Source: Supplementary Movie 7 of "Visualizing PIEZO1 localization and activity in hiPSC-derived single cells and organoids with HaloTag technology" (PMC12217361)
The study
The authors edited human induced pluripotent stem cells (WTC-11 line) so that both copies of PIEZO1, a mechanically activated, calcium-permeable channel, carry a HaloTag at the cytosolic C-terminus, near the pore. Dyes that bind HaloTag are used to image the channel's position and activity in cells derived from this line.

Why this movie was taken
It is the vehicle control (DMSO) for cells treated with Yoda1, a chemical PIEZO1 agonist. A live endothelial cell made from the edited line is labelled with JF646-BAPTA, a HaloTag dye that is brighter when it binds calcium. Left: TIRF close-up (grey) around one spot chosen because it stays in place; the green dot is the centre of its track and the green box the 3x3 pixel region measured. Right: intensity in that box (camera units) against time, drawn as the movie plays. Acquired at 200 frames per second; the clock runs from 0.00 to 9.98 s, and the file has fewer frames than were acquired. Scale bar 300 nm.

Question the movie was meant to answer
How does the calcium-dye signal at a single, stationary PIEZO1 spot behave over time in a vehicle-treated cell?

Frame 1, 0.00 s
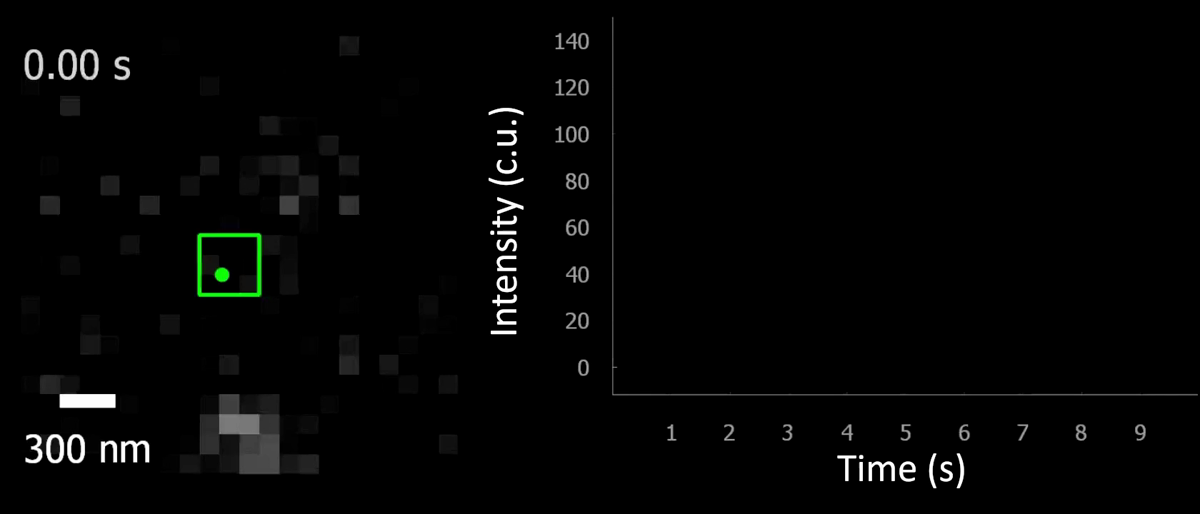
PIEZO1 is a trimeric channel in the endothelial plasma membrane. In other work, membrane tension is thought to flatten its curved blades and open a central pore (PMC5788504), letting in calcium that endothelial cells use to sense blood flow and their own traction forces. Here each subunit carries a HaloTag on its cytosolic end, so a fully labelled channel holds up to three JF646-BAPTA molecules close to the pore. Calcium entering there should reach the dye before it diffuses away, so brightening can report an opening. The same dye also blinks: on the Orai1 channel it switches reversibly to a fully dark state without any gating (PMC13192893). Yoda1 favours the open state; with DMSO alone, any openings should reflect basal activity, probably driven by resting membrane tension and cell-generated forces.

At the start, the tracked PIEZO1 site gives no clear signal: the measured region, about 300 nm across, is barely distinguishable from the background. A closed channel is one reading, but resting cytosolic calcium should already load this dye partly, and on Orai1 a closed channel keeps an estimated 20 to 50% of full brightness (PMC13192893). Dark dye or an absent channel therefore fit as well, and one frame of about 5 ms could miss a dim glow. Just under a micrometre away, a brighter cluster probably marks another labelled PIEZO1 with calcium-bound dye. No trace has been drawn yet.

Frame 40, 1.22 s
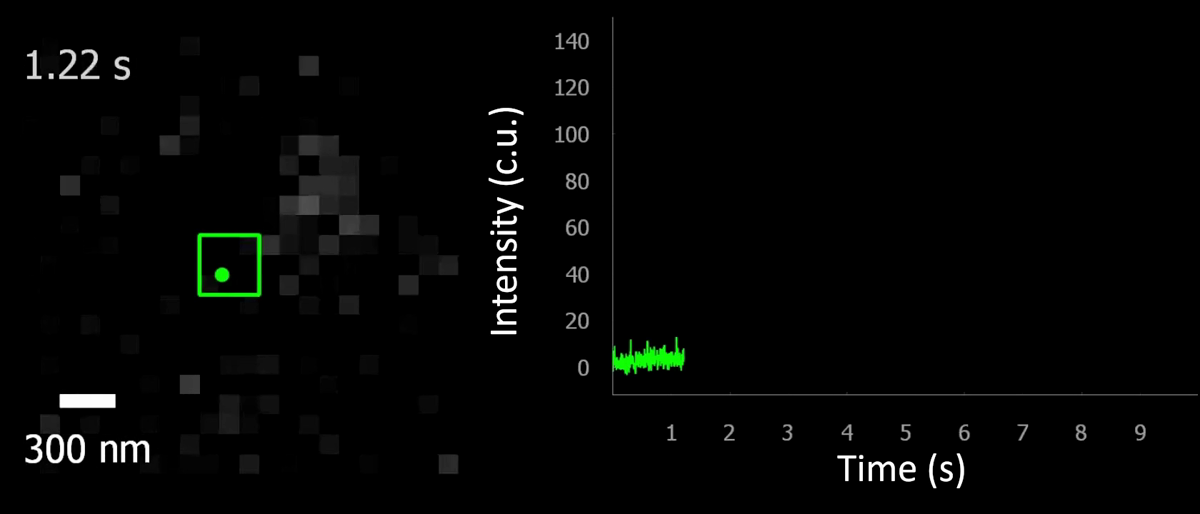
The tracked PIEZO1 site stays dark for the first 1.2 s. Its JF646-BAPTA signal remains within a few units of zero, and the isolated peaks to about 12 last too briefly to separate from photon noise. Hundreds of consecutive measurements now make a sustained, bright opening here unlikely over this period. A mostly closed channel would be expected at resting membrane tension without agonist, but it should still give some glow from resting calcium. Dark dye, or a channel not yet at this position, would look the same.

The surrounding membrane is less quiet. The bright site just under a micrometre away falls to about a fifth of its starting brightness within 0.2 s, then persists as a dim patch, so at least some dye is still there. Calcium leaving the dye, loss of one of several dyes or blinking would all fit. About 0.65 µm from the tracked site, on the opposite side, a second patch recurs with varying brightness and shape, strongest from about 1.0 s. It is probably another labelled PIEZO1 site with some calcium-bound dye, possibly mobile; its variation alone cannot show gating.

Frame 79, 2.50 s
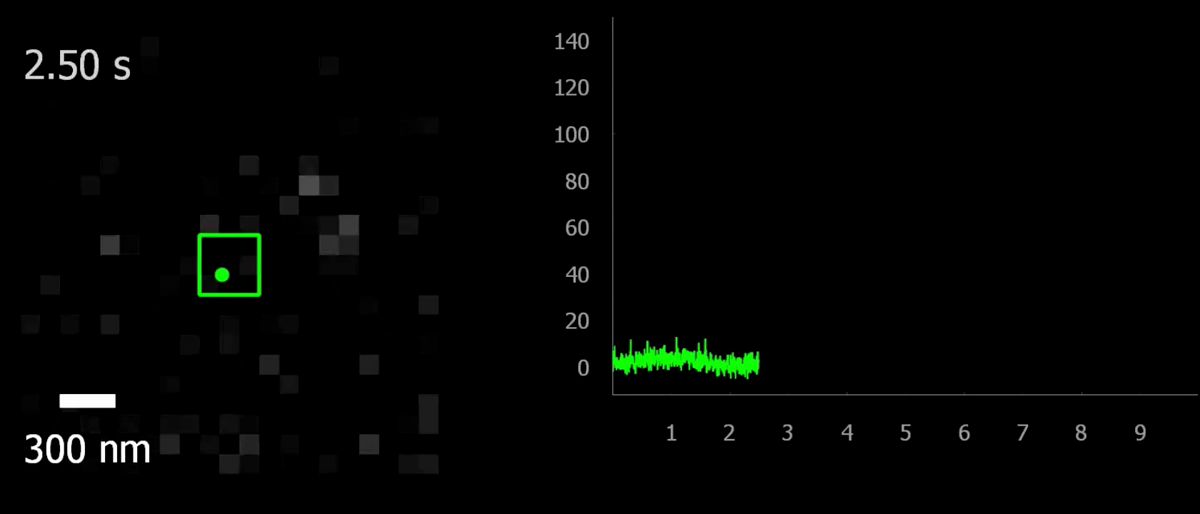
The tracked PIEZO1 site shows no clear opening through 2.5 s. Two more peaks, near 1.5 and 1.6 s, reach only about 10 to 12 and vanish at once, like the earlier ones. The average signal, about 4 units around 1 s, slips to about 1 after 1.7 s. This slow, small drift follows the patch 0.65 µm away, which brightens to its strongest between about 1.0 and 1.7 s and then weakens by half, so stray light from that patch is the likeliest cause. A slight fall in local calcium is possible but cannot be separated from it.

Elsewhere in the membrane, a small cluster brightens about 0.85 µm from the tracked site at 1.84 s and is gone in the next image, 0.03 s later, when the familiar patch is visible in its usual place. PIEZO1 diffusing at the 0.067 µm²/s measured in other cells (PMC6685976) would cover only about 0.1 µm in that time, so one channel did not make the trip between the two. A second labelled site briefly brightening fits better, though with so few photons a noise peak cannot be excluded.

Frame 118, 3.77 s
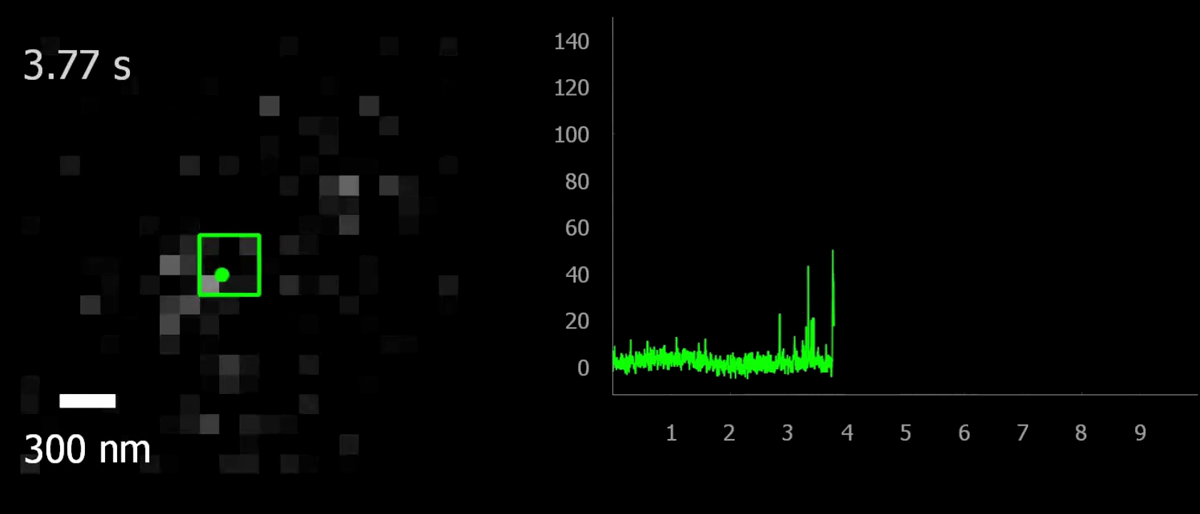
Light starts to flicker in the tracked region after nearly 3 s of quiet, but its source is off-centre. JF646-BAPTA jumps to about 23 near 2.9 s, to 43 at 3.34 s with a smaller burst of about 20 near 3.4 s, then to about 50 just before 3.77 s, returning to baseline between bursts. These abrupt rises stand well above the earlier peaks of about 12.

At 3.34, 3.42 and 3.77 s the glow is centred about 170 to 190 nm from the track centre, each time on the same side, and it is almost gone at 3.38 s. The measured region catches only part of it. One labelled channel, or a small group, flashing repeatedly in nearly the same place fits better than one passing through; it may be a close neighbour or the tracked channel in a slightly different position. Short basal openings could produce the flashes. Dye blinking is at least as good an explanation for the drops, because on Orai1 JF646-BAPTA takes about 30 ms to lose calcium (PMC13192893), whereas the 43-unit peak falls to about half within one or two hundredths of a second.

The patch 0.65 µm away stays visible and is strong at 3.54 s, when the tracked region is dark, which argues against a shared calcium rise across this membrane.

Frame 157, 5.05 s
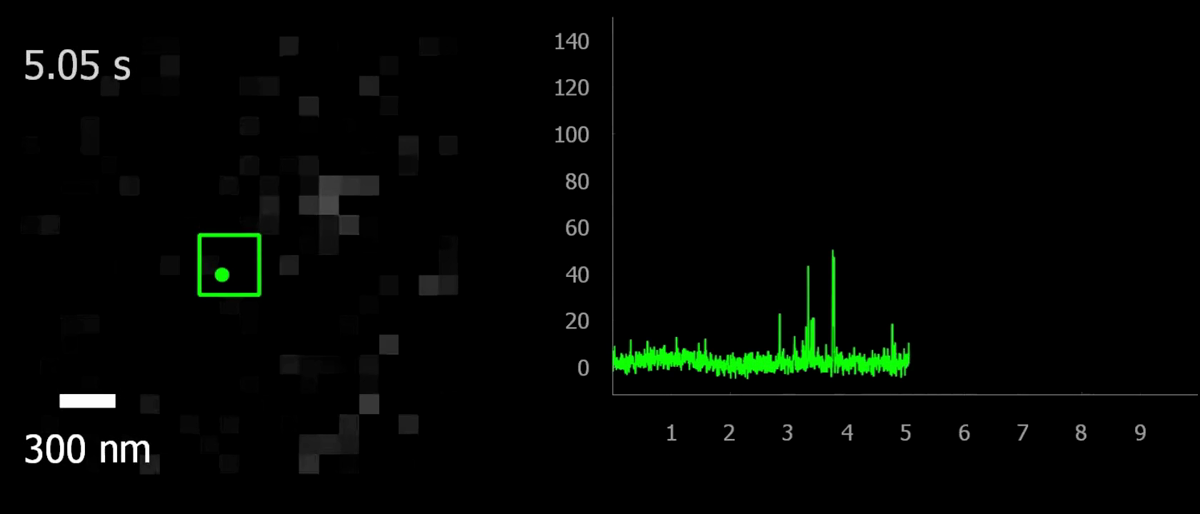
A probable labelled PIEZO1 moves along the membrane while the tracked site falls silent again. The dim patch first seen just under a micrometre from the site shifts sideways by roughly 0.4 µm between about 3.9 and 4.6 s, staying visible on the way, then settles about 0.95 µm from the site. That step fits the lateral diffusion of PIEZO1 measured in other cells, about 0.067 µm²/s (PMC6685976). The patch 0.65 µm away stays in place, so the whole membrane or field did not shift.

The burst in the tracked region near 3.8 s is a pair: JF646-BAPTA reaches about 50, dips to about 18, then returns to about 47 before falling below 10 within about 20 ms. Two brief openings could give the pair, but that final fall is faster than calcium unloading from this dye on Orai1, so blinking or movement out of the region fits it better. The off-centre glow is gone by 4.00 s, and the trace stays low for about a second.

Near 4.8 s the region gives one short, weaker rise to about 18, only modestly above the noise. If it comes from the same channel, at least some dye has survived. The silence could then be closure or a dark dye rather than complete bleaching. The baseline returns to about 2, with no lingering signal.

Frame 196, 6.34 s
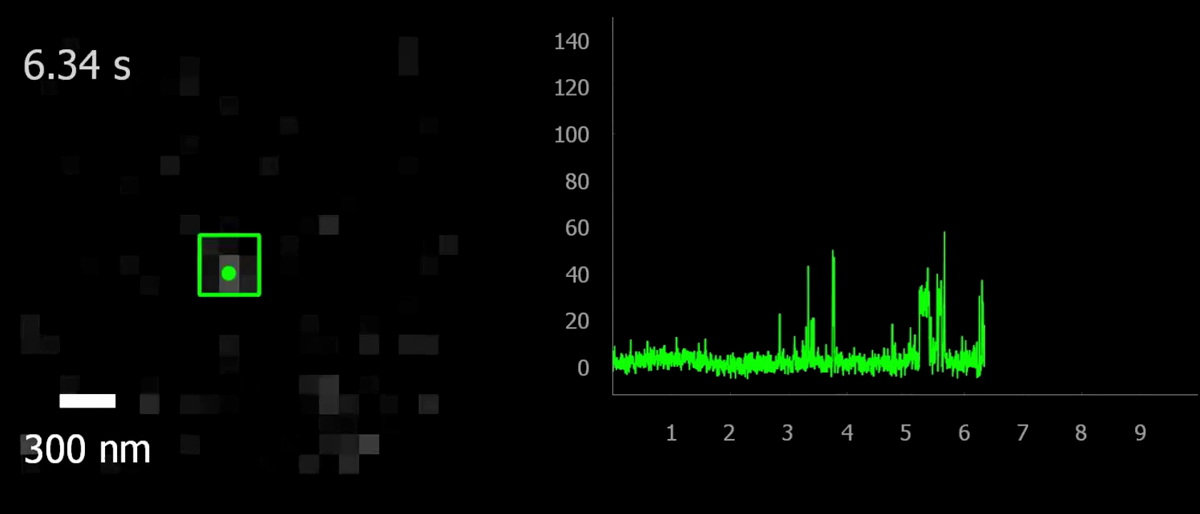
The tracked PIEZO1 site enters its most active phase so far, with its first sustained signal. JF646-BAPTA rises abruptly near 5.24 s and holds at about 22 to 35, peaking near 42, for roughly 150 ms. A few flickers follow between 5.5 and 5.7 s, the tallest reaching about 58 for only one or two samples. After half a second of quiet, another burst starts near 6.25 s and is still under way. The clustering fits a channel switching between an active mode and long closures, but rapid blinking between long dark periods gives the same pattern, with bright and dark times of about 0.1 to 0.2 s and about a second for this dye on Orai1 (PMC13192893). The differing heights may reflect one to three bright dyes or varying calcium influx.

The glow now lies on the track centre, within about 70 nm, through the plateau, the 5.5 to 5.6 s flickers and the new burst. The earlier flashes lay nearly 200 nm away, so a different channel, or the same one after a small move, is probably responsible now.

The patch 0.65 µm away shines alongside the 5.3 s plateau and is strong at 5.71 s while this site is dark. It then drops abruptly to background near 5.87 s, returns for about 0.1 s near 6.15 s, and is dark at 6.34 s while the tracked site glows. The two sites evidently change independently, and loss of its dye or departure of the channel could explain the drop.

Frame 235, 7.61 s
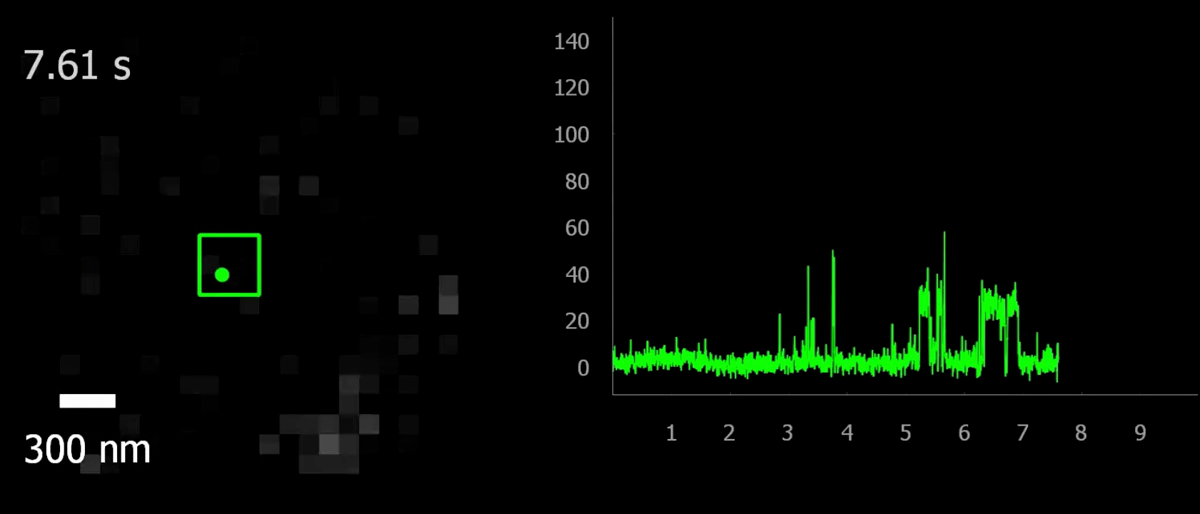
The tracked PIEZO1 site produces its longest active period so far, then goes dark abruptly. After brief flickers near 6.3 s, JF646-BAPTA holds at about 20 to 37 until 6.9 s, broken only by short partial dips and one drop to baseline near 6.7 s. This would fit a channel that stays mostly open for about half a second, with brief closures.

The plateau, about 27 units, matches the 28 units seen near 5.3 s. A repeated level suggests one recurring bright state rather than steadily accumulating calcium. A single dye switching between bright and dark gives exactly such on-off steps, and the drops reach the same level as the site's quiet periods, with none of the residual glow expected from a closed channel at resting calcium. Blinking is therefore at least as good a reading as gating.

The glow stays at the tracked site: its centre wanders by no more than about 50 nm, roughly 25 nm on average, as expected for an immobile channel located from few photons. The marker follows it only during this burst and rests at a fixed point otherwise, so immobility is shown for about 0.7 s. Lateral escape is an unlikely cause of the final drop, and the patch about 1 µm away remains visible before and after it, which argues against focus loss. Afterwards the site shows only weak peaks of 10 to 15; closure, a dark dye and bleaching all remain possible.

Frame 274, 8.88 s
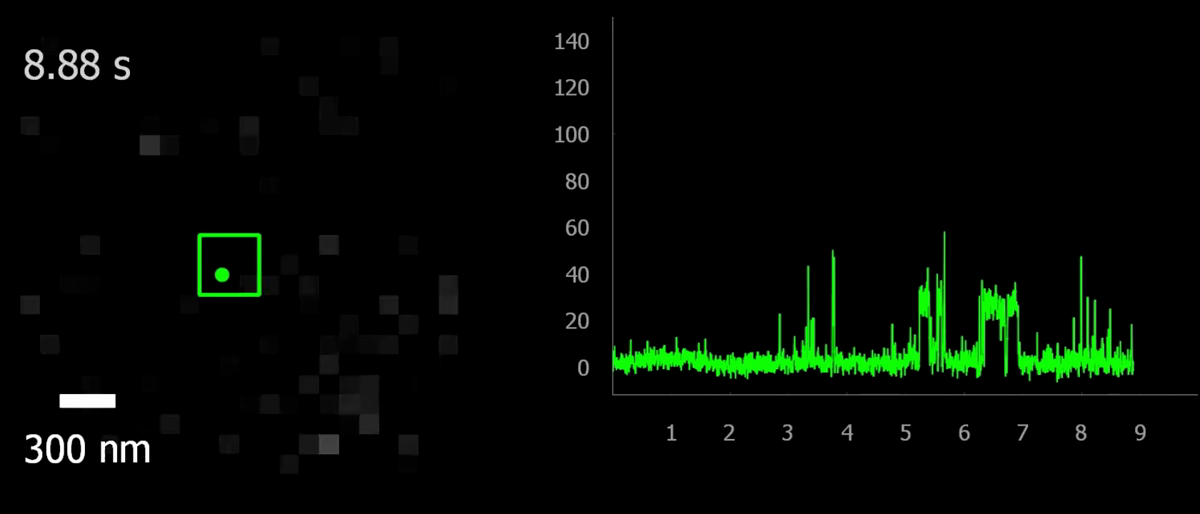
The tracked PIEZO1 site resumes activity after about a second of quiet, now as isolated flickers rather than a plateau. JF646-BAPTA rises to about 21 near 7.9 s, 47 at 8.0 s, then 30, 29 and 25 by 8.5 s, with a weaker peak of about 18 near 8.9 s. Each rise lasts only one or a few 5 ms samples, and the signal does not build up between them. The 47-unit flicker is back below 10 within about 20 ms, too fast for the 30 ms calcium unloading of this dye on Orai1 (PMC13192893). A dye passing briefly through its bright state fits such spikes better than calcium binding and release, although very short openings cannot be ruled out.

The glow at 8.23 s is centred within about 30 nm of the track centre, and a fainter one at 8.86 s also lies inside the measured region. The same site, rather than a passing channel, is the likely source of at least these two flickers. The drop at 6.9 s was therefore probably not complete bleaching. The falling peaks and widening gaps could mean waning activity or loss of some dyes, but there are too few to tell.

The patch about 1 µm away persists, dimming and shifting independently.

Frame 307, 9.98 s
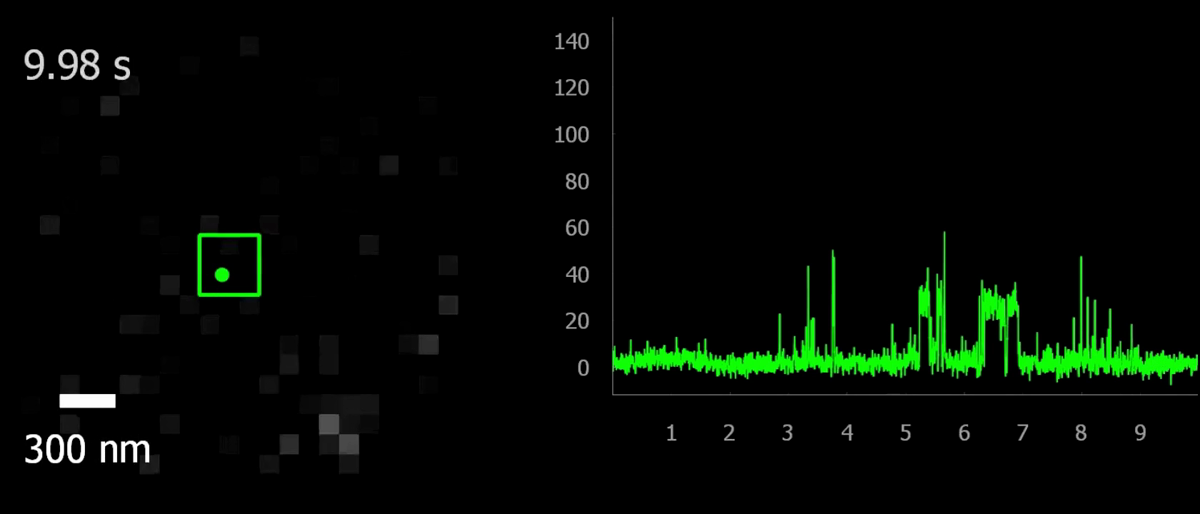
The tracked PIEZO1 site ends the recording dark. After the weak rise near 8.9 s, JF646-BAPTA stays within a few units of baseline for about a second, without flickers. Even the small peaks of 10 to 15 seen between 7 and 8.5 s are gone, so some of those were perhaps real, very brief events rather than noise. Its level now matches membrane that holds no visible spot, with no detectable residual glow of the kind a closed channel should keep at resting calcium. A dark or bleached dye therefore explains the ending at least as well as closure. The site did recover from a silence of similar length after 3.8 s, so bleaching is not certain, and no later burst can settle it. The patch about 1 µm away still glows and fluctuates, so focus and illumination have not failed.

Over 10 s, this vehicle-treated site was bright for slightly less than a tenth of the time, mostly in two plateaus. Sparse, clustered basal gating could give this pattern, but so could blinking of one or a few dyes, and one site cannot represent all channels.

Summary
PIEZO1 is a trimeric channel that, in other work, opens under membrane tension and admits calcium. JF646-BAPTA on its cytosolic HaloTags sits near the pore, so brightening can report calcium entering there, but the dye also blinks. In this DMSO-treated endothelial cell, the tracked site was dark for nearly 3 s. Flashes reaching about 50 units followed between 2.9 and 3.8 s; those imaged were centred nearly 200 nm off the site. After about a second of near silence and one weak rise at 4.8 s, the site itself entered its most active phase: a plateau of about 150 ms from 5.24 s, flickers up to 58 at 5.5 to 5.7 s, and a longer, interrupted plateau from about 6.3 to 6.9 s. Isolated flickers returned between 7.9 and 8.9 s, then it stayed dark to 9.98 s. The signal fell to baseline after each burst, so calcium did not visibly accumulate. Sparse basal gating and dye blinking both fit. Around it, one labelled spot slid about 0.4 µm along the membrane between 3.9 and 4.6 s, and another vanished abruptly near 5.9 s with only brief, weak returns.

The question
The signal at this vehicle-treated site is mostly at baseline, interrupted by brief flickers and two plateaus near 27 units; it is bright for slightly less than a tenth of the recording. The movie answers clearly for the signal, but not for channel activity. The trace at 2.50 s shows the early quiet, 5.05 s the first flickers, 7.61 s both plateaus, and 9.98 s the full record. The images at 5.30, 6.37, 6.76 and 8.23 s place that later glow at the site; those at 3.34 and 3.77 s do not. The site is followed as a moving point only from about 6.2 to 6.9 s, so the early quiet may mean a dark dye or no channel there. On Orai1, a closed channel keeps an estimated 20 to 50% of full JF646-BAPTA brightness and calcium leaves the dye in about 30 ms, whereas blinking drops to background within 10 ms (PMC13192893). Here the dark level equals empty membrane and single flickers vanish within about 20 ms, which favours blinking for many of the transitions. In the study's matching Yoda1 movie, one site held about 95 units for most of its first 5.4 s, stepped between there and about 40 to 50, and lost its signal at 8.2 s. That contrast is in the direction expected of the agonist, but one site each cannot measure its effect.

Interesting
First, activity comes in clusters: both plateaus fall between 5.2 and 6.9 s, flanked by flickers and long silences. The channel may switch between active and inactive modes, local tension may change, or a dye may leave a long dark state. Confidence in gating is low. Dwell-time analysis of many sites, with a calcium-insensitive HaloTag dye as a blinking control and a pore blocker, would test this.

Second, several brief flickers (47 to 58) exceed the plateaus (about 27), although short openings should load dye less. The plateau is close to the last level of the Yoda1 site, about 35, before its signal was lost in one step, so it may be one bright dye, with brief flickers adding a second. Confidence is low, because the two cells may differ in labelling and illumination. Counting dyes by bleaching, sparse labelling and faster imaging would help.

Third, patches 0.65 to 1 µm away vary independently of the tracked site, with no visible shared rise, and at least one moves. They are probably PIEZO1, since a knockout cell filmed in the same study shows few such spots. Confidence is moderate for independence, low for the cause. Two-colour tracking with a calcium-insensitive dye, plus disruption of actin or myosin, would separate movement from gating and test cell-generated forces.

